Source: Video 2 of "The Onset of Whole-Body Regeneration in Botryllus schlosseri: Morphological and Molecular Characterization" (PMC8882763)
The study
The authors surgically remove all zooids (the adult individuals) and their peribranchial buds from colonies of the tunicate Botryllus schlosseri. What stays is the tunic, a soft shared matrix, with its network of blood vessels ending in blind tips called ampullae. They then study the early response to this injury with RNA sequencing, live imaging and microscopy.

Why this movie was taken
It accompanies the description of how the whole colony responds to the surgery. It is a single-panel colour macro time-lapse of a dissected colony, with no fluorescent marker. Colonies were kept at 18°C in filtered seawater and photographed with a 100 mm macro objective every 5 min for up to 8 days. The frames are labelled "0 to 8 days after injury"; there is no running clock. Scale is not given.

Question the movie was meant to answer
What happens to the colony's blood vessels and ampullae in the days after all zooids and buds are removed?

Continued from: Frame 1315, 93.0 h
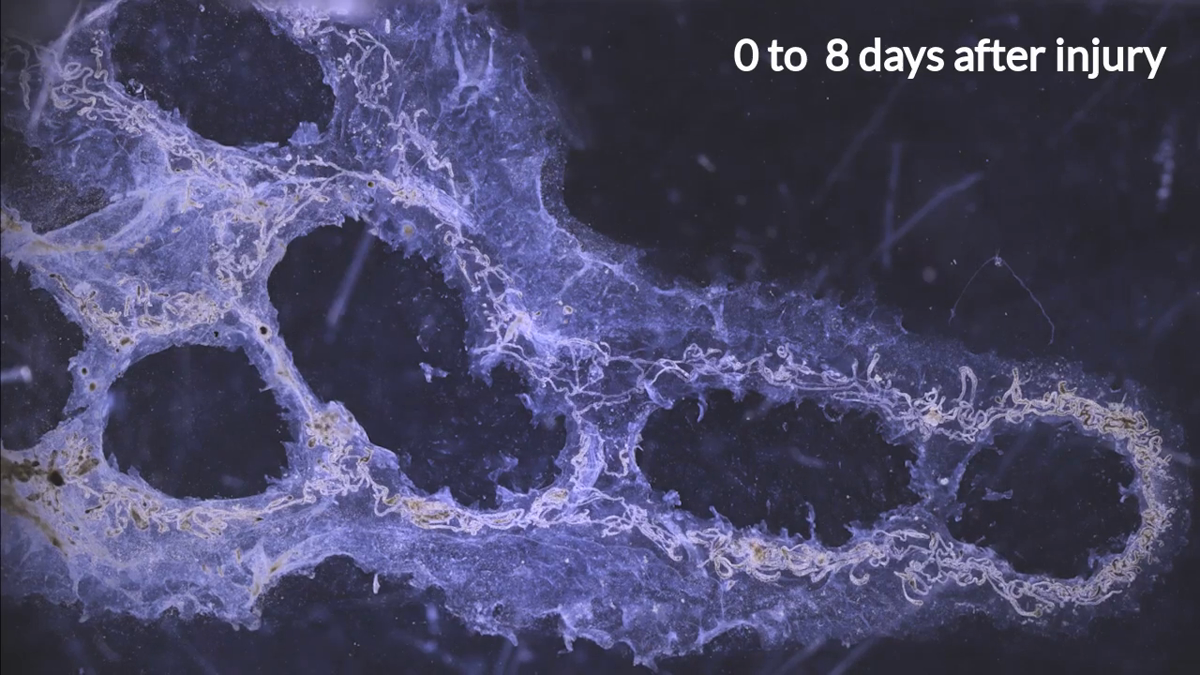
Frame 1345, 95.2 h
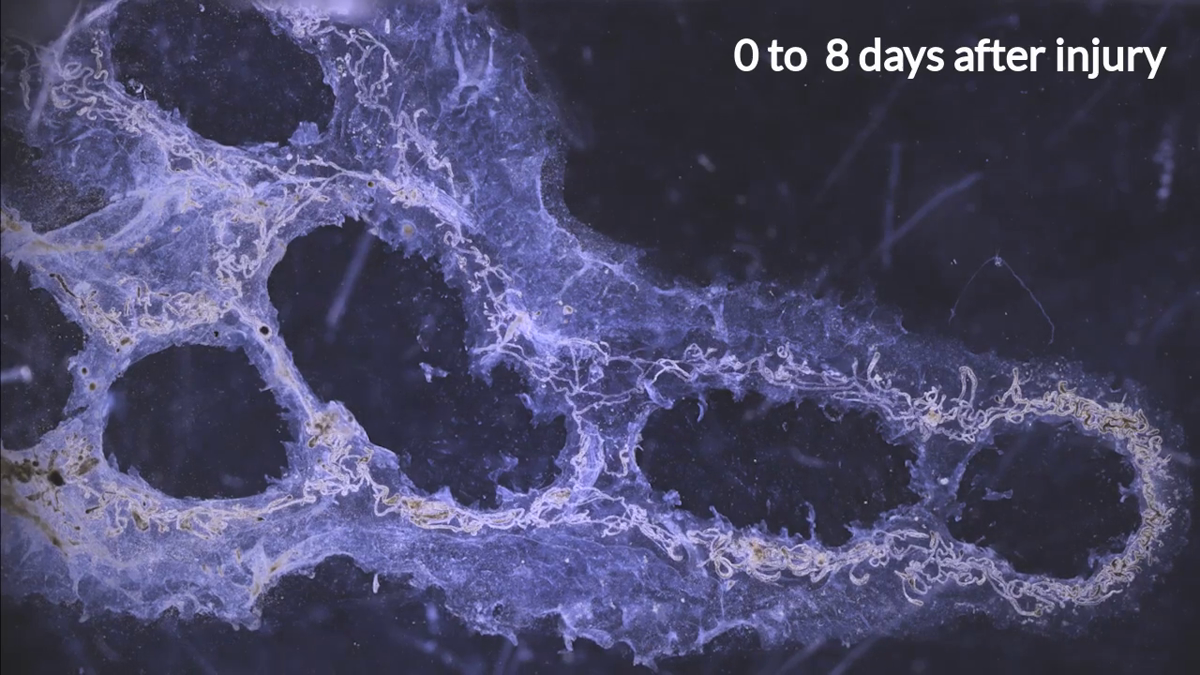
The vascular network holds nearly still over these two hours. On the outer flank beside the elongated gap, the same winding tubes, hooks and fine connecting strands keep their paths and calibre, and the loops at the tip and the mesh at the junction beside the large gap also persist. Any further thinning is too slow to separate from frame-to-frame variation, as expected for shrinkage that has taken tens of hours to show.

With little displacement left, the vessels have probably reached a rough balance between residual tension and their hold on the matrix. The tunic margin and gap edges also stay put, so this stillness is not bought by wound closure. The compact bodies at the junction before the tip and in the opposite cord remain in place without resolved growth. Stillness does not show that the tissue is inactive: haemocyte movement, epithelial remodelling or cell proliferation could continue below this resolution. Neither flow nor fusion is resolved.

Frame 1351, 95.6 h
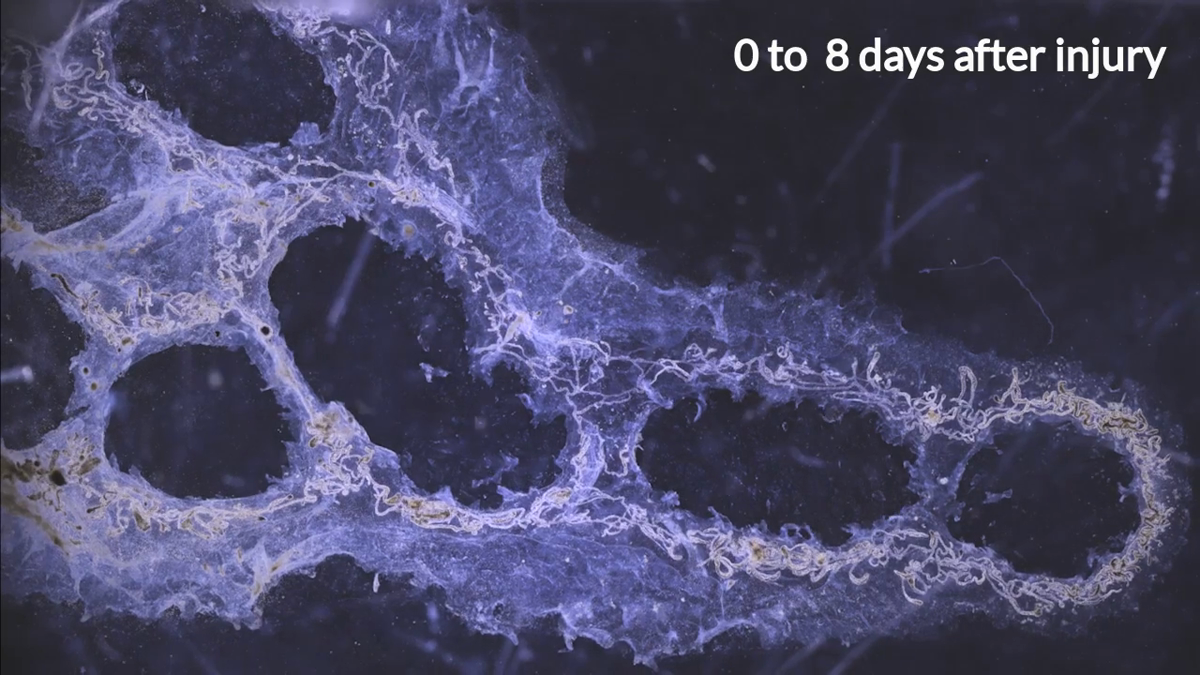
The vascular network keeps its form over these roughly 20 minutes. Around the smaller interior gap on the older side, the looping tubes, knots and pigment deposits keep their paths and relative positions, and the loops at the tip and the mesh at the junctions persist. The compact bodies before the tip and in the opposite cord are also unchanged. The vessels are not measurably retracting or thinning further.

The thin free margin beside the smaller gap seems to settle, but the whole scene shrinks by the same slight proportion in every direction, so this is a change of view, probably in water level, and not movement of the tunic. A loose filament in the water beside the colony swings to a new position in the same interval, which fits disturbed water. The margin is therefore neither contracting nor closing the wound. Neither flow nor fusion is resolved.

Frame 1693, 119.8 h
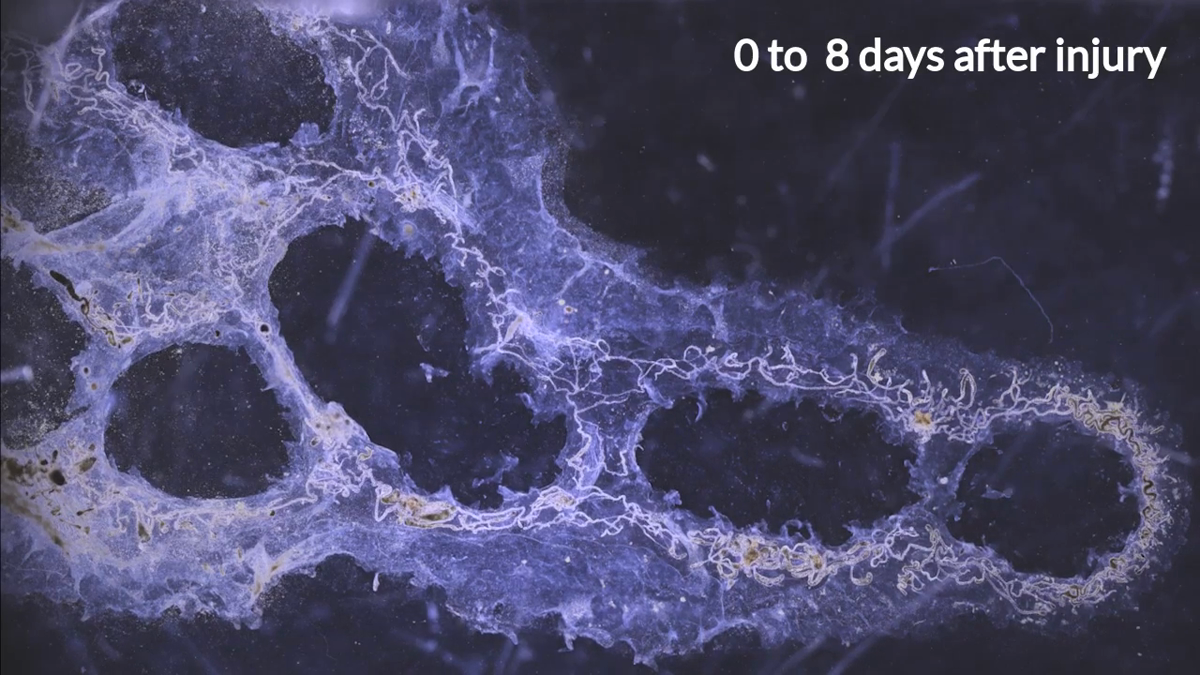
The vessels keep shrinking into threads over this day while compact bodies among them grow, so regression and probable regeneration now run side by side. The older side thins furthest: around the smaller interior gap, looping tubes fade gradually, leaving fine strands in an increasingly hazy tunic. Toward the tip, tubes beside the elongated gap also narrow, but their hooks and loops stay distinct.

At the junction just before the tip, the compact body enlarges into a lobed, pigmented mass with vessels still joining it; its pigmented area rises about fivefold. Two masses in the opposite cord beside the elongated gap also expand. Growth at these few sites, marked in companion enlargements of this colony, fits regenerating bodies acquiring pigment, although recruited pigment cells could account for part of it. Separate dark fillings elsewhere, including a tube that lengthens on the older bridge, are more probably pigment cells or debris inside narrowed lumens.

Fine particles build up in the older gaps, most clearly from about 107 h. They could be shed cells or tunic debris, hinting at local degeneration, or microbes or settled sediment. The gaps remain open, and no flow or fusion is resolved.

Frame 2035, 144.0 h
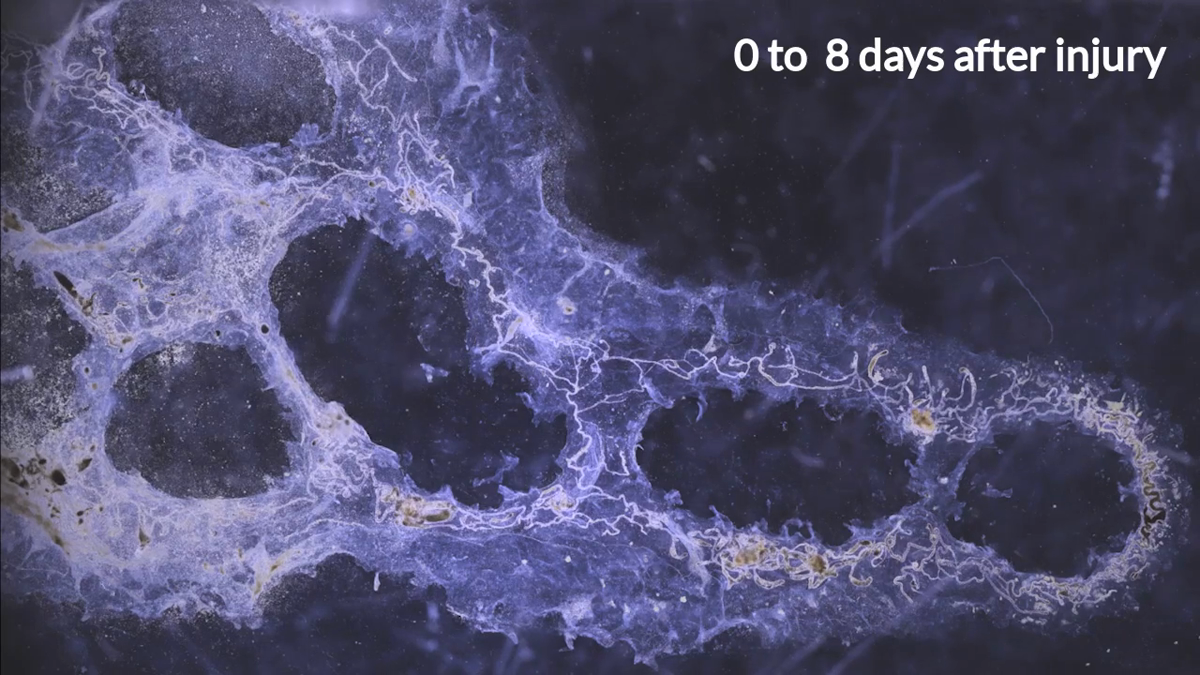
The colony now diverges: vessels on the older side lose definition, while those toward the tip persist as a simpler, thinner network that carries the growing bodies. Around the smaller interior gap, many threads fade gradually into granular, hazy tunic. At the junction between the large and elongated gaps, several fine cross-strands weaken as a few winding lines remain distinct, which supports selective loss of branches over uniform shrinkage. Epithelial regression and cell death are probable, though clouding tunic could also hide surviving vessels.

The lobed mass at the junction just before the tip nearly doubles its pigmented area, and the two masses in the opposite cord enlarge as well. They are probably regenerating bodies, though neither a heart nor feeding organs can be resolved. At the extreme tip, dark material instead collects inside winding tubes and distends one segment, so it probably marks pigment cells or debris pooling in a lumen rather than simple concentration by narrowing.

The particles in the older gaps keep increasing, and a patch against the smaller gap's edge expands over many hours. That local growth fits shedding from degenerating tunic or microbial growth better than even settling of sediment. The gaps remain open, and no flow or fusion is resolved.

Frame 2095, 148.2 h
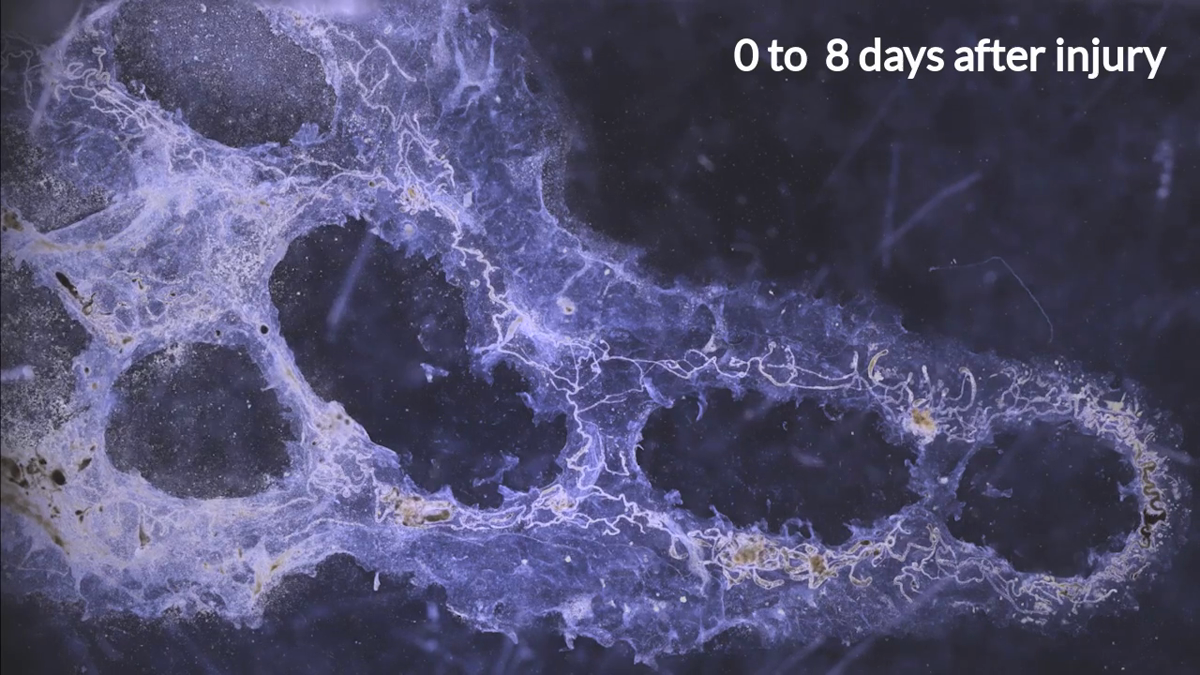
The older side keeps gathering granular material while the tip-ward vessels hold. On the broad bridge between the smaller and large gaps, granular material thickens gradually over these four hours, roughening the tunic beside the large gap and making the faint threads there harder to follow. The bridge outline and its dark pigment deposits stay in place, so the tissue is not contracting or tearing.

Granularity on or within the tunic, and not only in the open gaps, fits local breakdown or microbial growth on weakened matrix. Settled particles could still contribute, and the frames cannot separate shed tunic cells from microbes. Any vessel loss beneath the haze is therefore uncertain.

Toward the tip, the winding tubes and junction mesh keep their paths and calibre, and the lobed mass before the tip and its counterparts in the opposite cord show no clear further growth in this short span. This supports the divergence noted earlier, but persistence does not prove viability. The gaps remain open, and no flow or fusion is resolved.

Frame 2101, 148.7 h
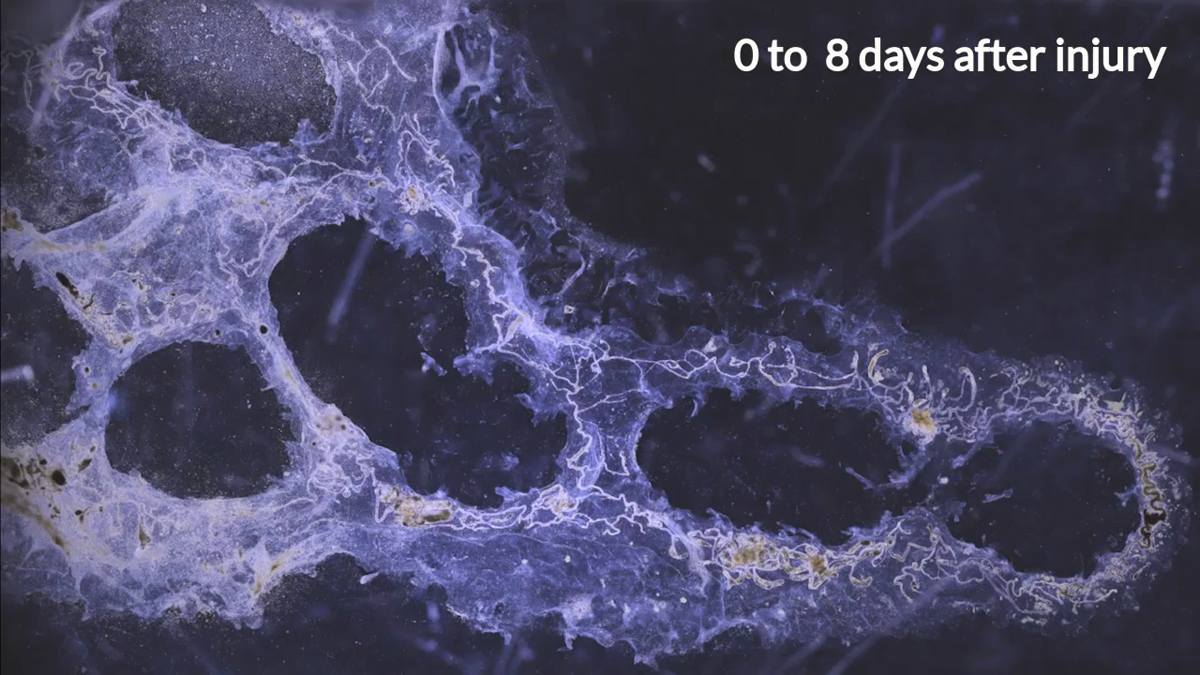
A weakened outer strip of tunic is abruptly stripped away, while the vascular cords stay in place. Within about 20 minutes, much of the sheet outside the large and elongated gaps disappears, leaving tatters, a few exposed strands and a new edge close to the vessels. The bridge just before the tip also loses much of its matrix. Loose particles clear from several gaps and from the broad older bridge at the same moment, so a rinse or water change is the likely trigger, rather than cell-driven contraction. Slow matrix breakdown probably made this ampulla-free tunic fragile beforehand.

Winding vessels beside the tear keep their paths and do not recoil, so they carry little tension there or remain well gripped by the surviving tunic. The lobed, pigmented mass at the edge of the damaged bridge stays attached with its vessels, as expected if it is tissue integrated with the network rather than loose debris.

The granularity on the older bridge proves largely superficial: threads beneath it are now clearer, so some apparent vessel loss was concealment. No fusion is resolved.

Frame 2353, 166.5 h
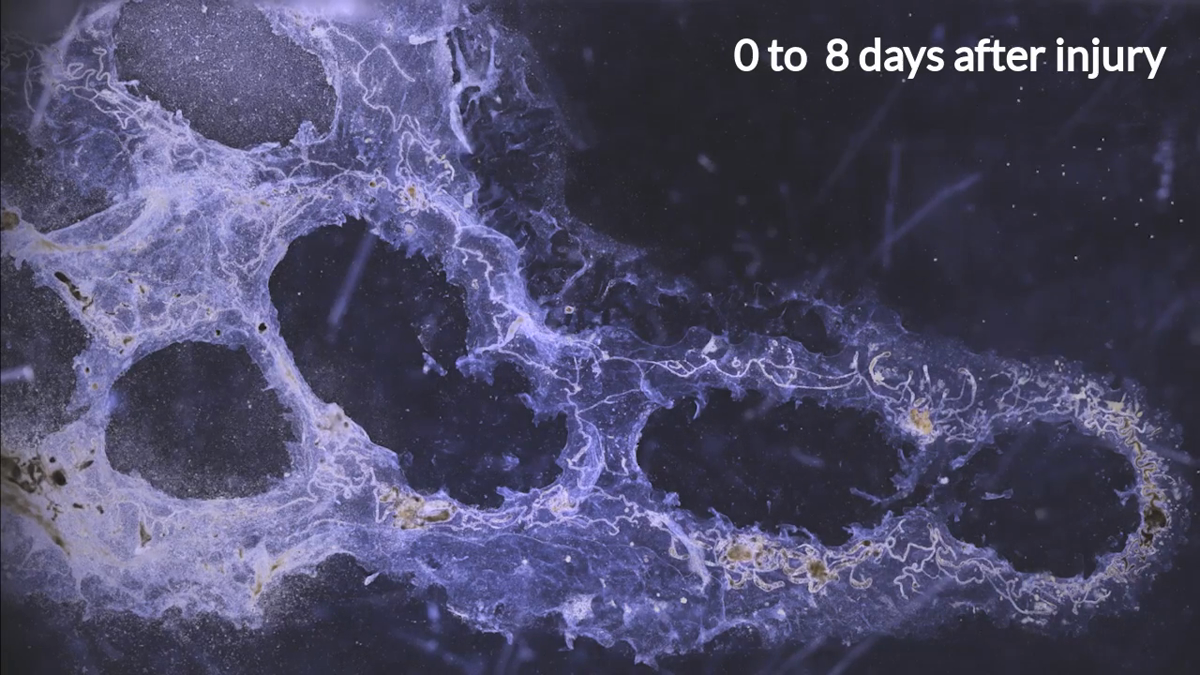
The vessels hold their paths but keep fading slowly, and the stripped outer tunic does not rebuild. Around the large gap, the main winding vessels stay traceable, while fine threads on the older bridges and at the junction before the elongated gap lose contrast gradually. Continued epithelial regression is probable, with returning haze concealing some lines.

The pigmented bodies now part ways. The lobed mass at the junction before the tip holds its size, its growth having levelled off. In the opposite cord, one mass pales and loses pigmented area while its neighbour stays dark, so they may be taking different fates, though pigment is only an indirect guide to tissue. At the extreme tip, the dark filling spreads and distends its tube into a wider, browner pocket, as if more pigment cells or debris were collecting there.

Beside the tear, a loose flap of tunic on the older side narrows into a folded, bright-edged strip, mostly by about 160 h. Nearby vessels barely move, so settling or curling of weakened matrix is likelier than vascular pull.

Granules build up again in the older gaps and along the older margin after their abrupt clearance. Discrete specks also appear on bare substrate beyond the colony from about 163 h, so not all particles need come from decaying tunic; microbes or settling material are plausible. The gaps remain open, with no fusion resolved.

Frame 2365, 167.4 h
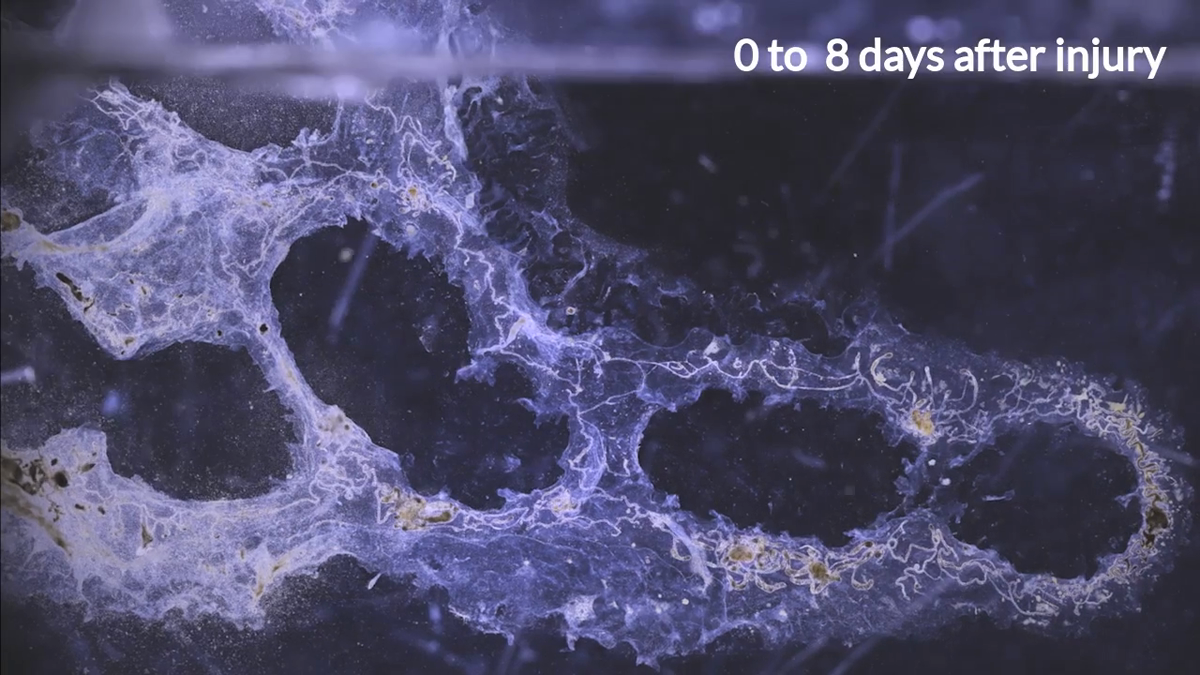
A weakened bridge on the older side gives way, turning the smaller interior gap into an open bay. It is lost within about 10 minutes, leaving a pointed stump beside the pigment deposits and a blunt one opposite; afterwards both hold still. The missing segment, with its two pigment spots, is not recognisable on either stump, so it was probably carried away rather than drawn in by contraction.

Loose particles clear from this gap and from the bare substrate in the same step, and tatters near the tip swing to new positions. Another rinse or water change is therefore the likely trigger, acting on matrix already weakened by degeneration or microbial growth. The specks on the substrate were evidently loosely held.

The break removes one possible vascular route, but vessels and pigment deposits beside it neither recoil nor shift relative to one another, which again argues for little stored tension. Tip-ward vessels keep their layout, and the pigmented bodies beside the elongated gap stay in place. A blurred edge hides part of the older end by 166.9 h, so its fate cannot be read. No fusion is resolved.

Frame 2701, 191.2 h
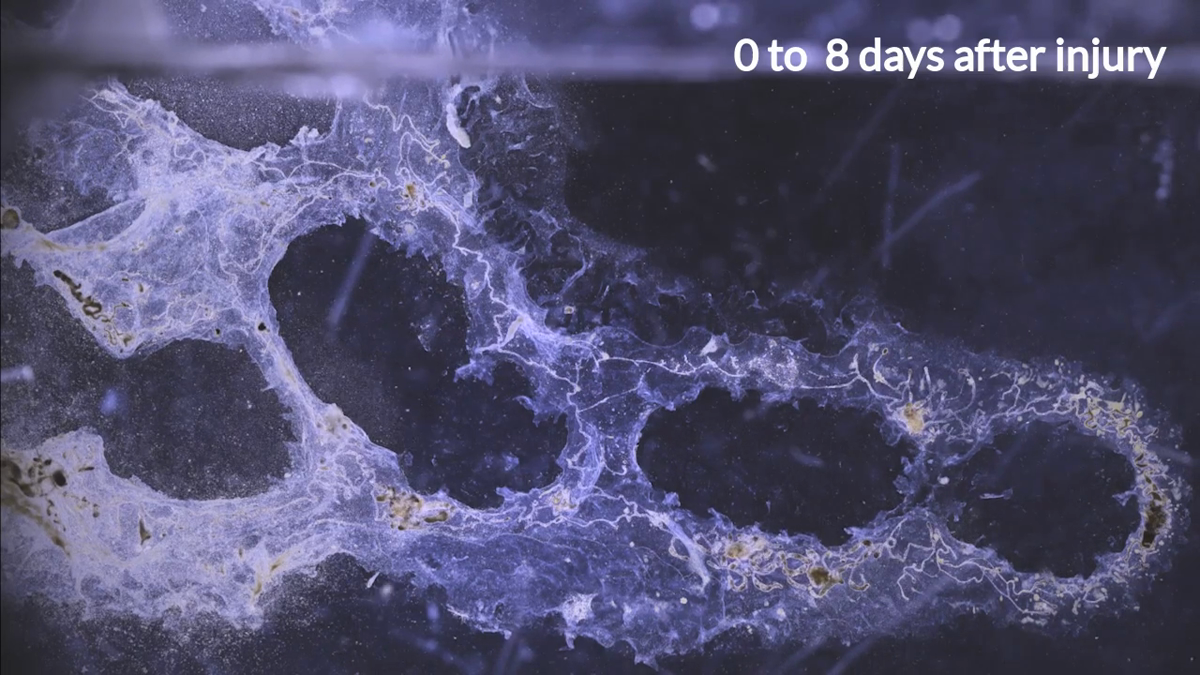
The surviving vessels keep regressing slowly while the lobed body at the junction before the tip persists among them. On the outer flank beside the elongated gap, the winding tubes that had persisted become thinner and partly granular, so the tip-ward network is now losing definition too. Its main paths and those beside the large gap can still be traced. Epithelial regression is probable, with returning particles hiding some threads.

The junction body stays compact and pigmented, with vessel-like ends clustered around it, and is the strongest candidate for a regenerating zooid. Its counterparts differ: in the opposite cord, one keeps paling while its neighbour darkens into a compact lump, perhaps regressing or filling with pigment cells. The cluster beside the large gap grows a little more lobed and pigmented.

Beside the older stump, broken dark deposits gradually join into a longer, looped tube, clearest from about 179 h. At the extreme tip, the dark filling spreads further along its tube. Slow squeezing of lumens or migration of pigment cells could do this; it does not prove circulation.

The stumps neither extend nor rejoin, and the gaps stay open. By day 8, most of the network has retracted, thinned and partly faded around a few compact bodies whose viability cannot be judged at this scale.

